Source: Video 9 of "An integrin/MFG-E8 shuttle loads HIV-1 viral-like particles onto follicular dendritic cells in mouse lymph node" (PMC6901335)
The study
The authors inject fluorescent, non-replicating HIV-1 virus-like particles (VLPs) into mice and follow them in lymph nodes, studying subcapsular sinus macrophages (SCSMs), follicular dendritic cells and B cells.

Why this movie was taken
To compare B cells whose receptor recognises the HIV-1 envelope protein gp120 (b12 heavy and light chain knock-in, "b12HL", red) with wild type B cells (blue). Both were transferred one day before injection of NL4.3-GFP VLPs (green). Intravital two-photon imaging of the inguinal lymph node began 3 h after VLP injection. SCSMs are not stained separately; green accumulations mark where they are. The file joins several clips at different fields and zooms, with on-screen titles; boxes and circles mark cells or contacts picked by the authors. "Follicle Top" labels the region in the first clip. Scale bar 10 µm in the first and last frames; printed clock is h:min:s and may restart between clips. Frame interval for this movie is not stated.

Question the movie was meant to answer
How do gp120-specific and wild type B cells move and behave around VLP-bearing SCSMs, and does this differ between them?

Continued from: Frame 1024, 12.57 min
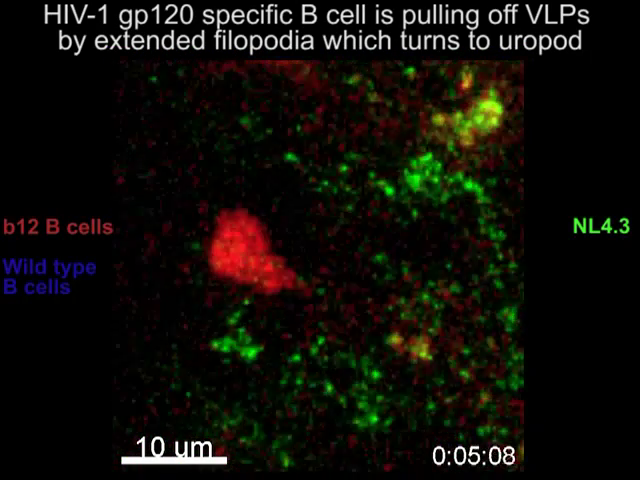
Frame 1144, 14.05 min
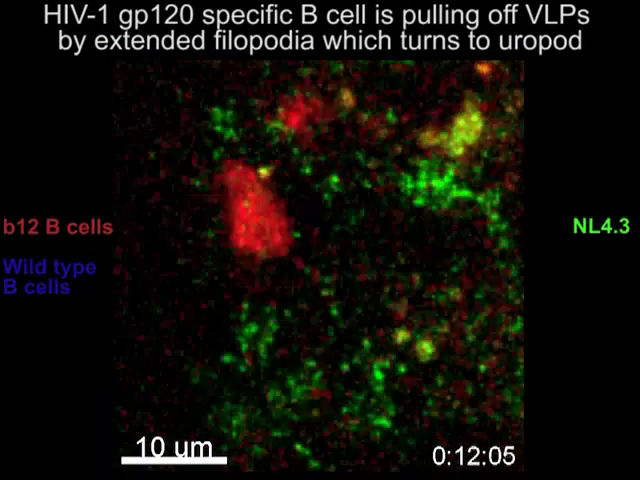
The gp120-specific cell stretches and recoils against a tail whose tip is held beside VLPs, so its rear is anchored close to antigen. From 5:08 to about 7:30 the body edges about 2 µm away, drawing out a thin process about 6 µm long, as an adherent uropod would. The tip then comes in by about 2 µm, and near 9:45 the body slides back about 2 µm, which fits actomyosin shortening the tail from both ends.

NL4.3-GFP puncta sit at the tip. From about 9:00 to 11:05 a bright punctum just beyond it moves about 1.8 µm to meet it, while most VLPs elsewhere barely shift, although the starting cluster moves about 1 µm the same way. The cell is probably pulling on a VLP or on the macrophage process that holds it; local tissue movement could contribute. The punctum goes no closer to the body, so this suggests traction rather than completed extraction. By 12:05 the cell has rounded and its tail has thinned to a faint thread that still points to the punctum.

From about 11:30, a blunt protrusion grows beside a two-channel punctum that appeared a minute earlier, perhaps VLP-bearing debris or an autofluorescent fragment. One dim b12HL cell crosses near the tail between about 6:00 and 7:30. Another enters beyond the front at about 10:20 and is still there, dimmer, at 12:05.

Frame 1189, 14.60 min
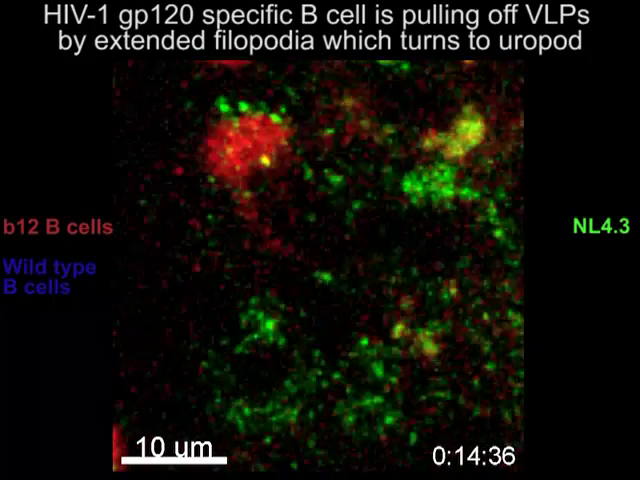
The gp120-specific cell crawls about 7 µm into a VLP cluster and settles against it, while its old anchor finally gives way. Its front reaches the cluster by 12:52, the body follows over the next minute, and the cell then rounds up, fitting receptor engagement that brakes migration. The puncta, first a compact clump, end as an arc along its leading edge. Receptors may be gathering them, or the cell may be pushing and spreading the macrophage process that holds them.

A thin thread still runs from the rear to the NL4.3-GFP punctum at the former anchor until about 13:12. It then breaks into faint pieces, one lying between the cell and that punctum, as if a membrane tether is stretching thin or being left behind. The punctum drifts about 1.5 µm the cell's way but never reaches the body, so the rear lets go without visible extraction.

The two-channel punctum shifts only about 1 µm while the cell slides across it, and another punctum seen over the body was already there before the cell arrived, so overlap is weak evidence of capture. The second b12HL cell brightens, touches VLPs at the same cluster, then disappears within about a minute of its brightest contact, so its contact is brief.

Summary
Subcapsular sinus macrophages probably hold VLPs at the follicle top, where B cells crawl past and sample them. In the first field (0.00–4.31 min), b12HL cells remained at author-picked sites near VLPs while several wild type cells crossed those sites or paused and left. Tracked b12HL cells typically moved 2.4 µm in 4 minutes and wild type cells 6.1 µm. That fits gp120 binding slowing migration, although one b12HL cell travelled about 40 µm and wild type cells occupied one deposit for more than 8 minutes. In the second field (4.35–8.15 min), a b12HL cell crossed a deposit and left most GFP behind, while a wild type cell lingered longer before largely detaching.

In the third field (8.18–11.50 min, about an hour on the printed clock), one b12HL cell stayed moored by a process next to VLPs, while another eventually crawled off with a true uropod. In the last field (11.50–14.60 min), a b12HL cell's thin rear process, reaching VLPs, became its uropod. A thread of that tail stayed beside VLPs through turns and recoils until the cell settled against another cluster. Probable drivers are receptor binding, integrin adhesion and actomyosin contraction, none of which was measured.

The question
Partly. Both B cell types reach VLP-bearing sites, but b12HL cells more often stay, whereas wild type cells more often pass or pause. The first field shows this best (0.00–4.31 min), and the moored cell beside transient wild type neighbours supports it (8.18–11.50 min). The second field runs against it (6.19–8.15 min). In other work, b12HL cells slowed at gp120-bearing lymph node macrophages, made repeated brief contacts and carried antigen in their uropods (PMC4574315). Here the cells are few and author-selected, and SCSMs are unstained, so neither a population difference nor attraction is established. A process turning into a uropod is supported in the last field (11.50–12.06 min), but not for the moored cell. Pulling on VLPs is suggested once (13.4–13.85 min); completed extraction is not, because no VLP clearly leaves a macrophage with a cell. The last field lacks wild type cells.

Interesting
1. In the last field, a VLP punctum just beyond the tail tip moves about 1.8 µm toward the b12HL cell (13.4–13.85 min) while most other VLPs barely shift, then stops. The cell could be pulling a macrophage process through receptor-bound gp120. Confidence is moderate to low, because a nearby cluster also moves about 1 µm and this is one cell. Test with membrane-labelled macrophages, myosin IIa-deficient b12HL cells and wild type tails as a control.

2. The moored b12HL cell has a dark void from about 9.1 min, and GFP appears over it from about 10.7 min. It could be a vesicle containing internalised VLP. Confidence is low because depth overlap remains possible. Test with a pH-sensitive VLP label, a B cell membrane marker and z-stacks.

3. The multichannel body beside that process is lobed at 8.52 min and appears as several round bodies by 11.47 min. It could be a macrophage with loaded phagosomes, or a fragmenting cell. The change is fairly clear, but focus may contribute. Test with CD169 and caspase reporters, plus uninjected controls for autofluorescence.

4. Wild type cells can stay long at a deposit: more than 8 minutes in the first field, and in the second one detaches with a thin GFP-bearing strand still joining them (8.04–8.15 min). This could reflect complement-receptor adhesion or a pulled macrophage process. Confidence is low. Test with CR1/2-deficient B cells.

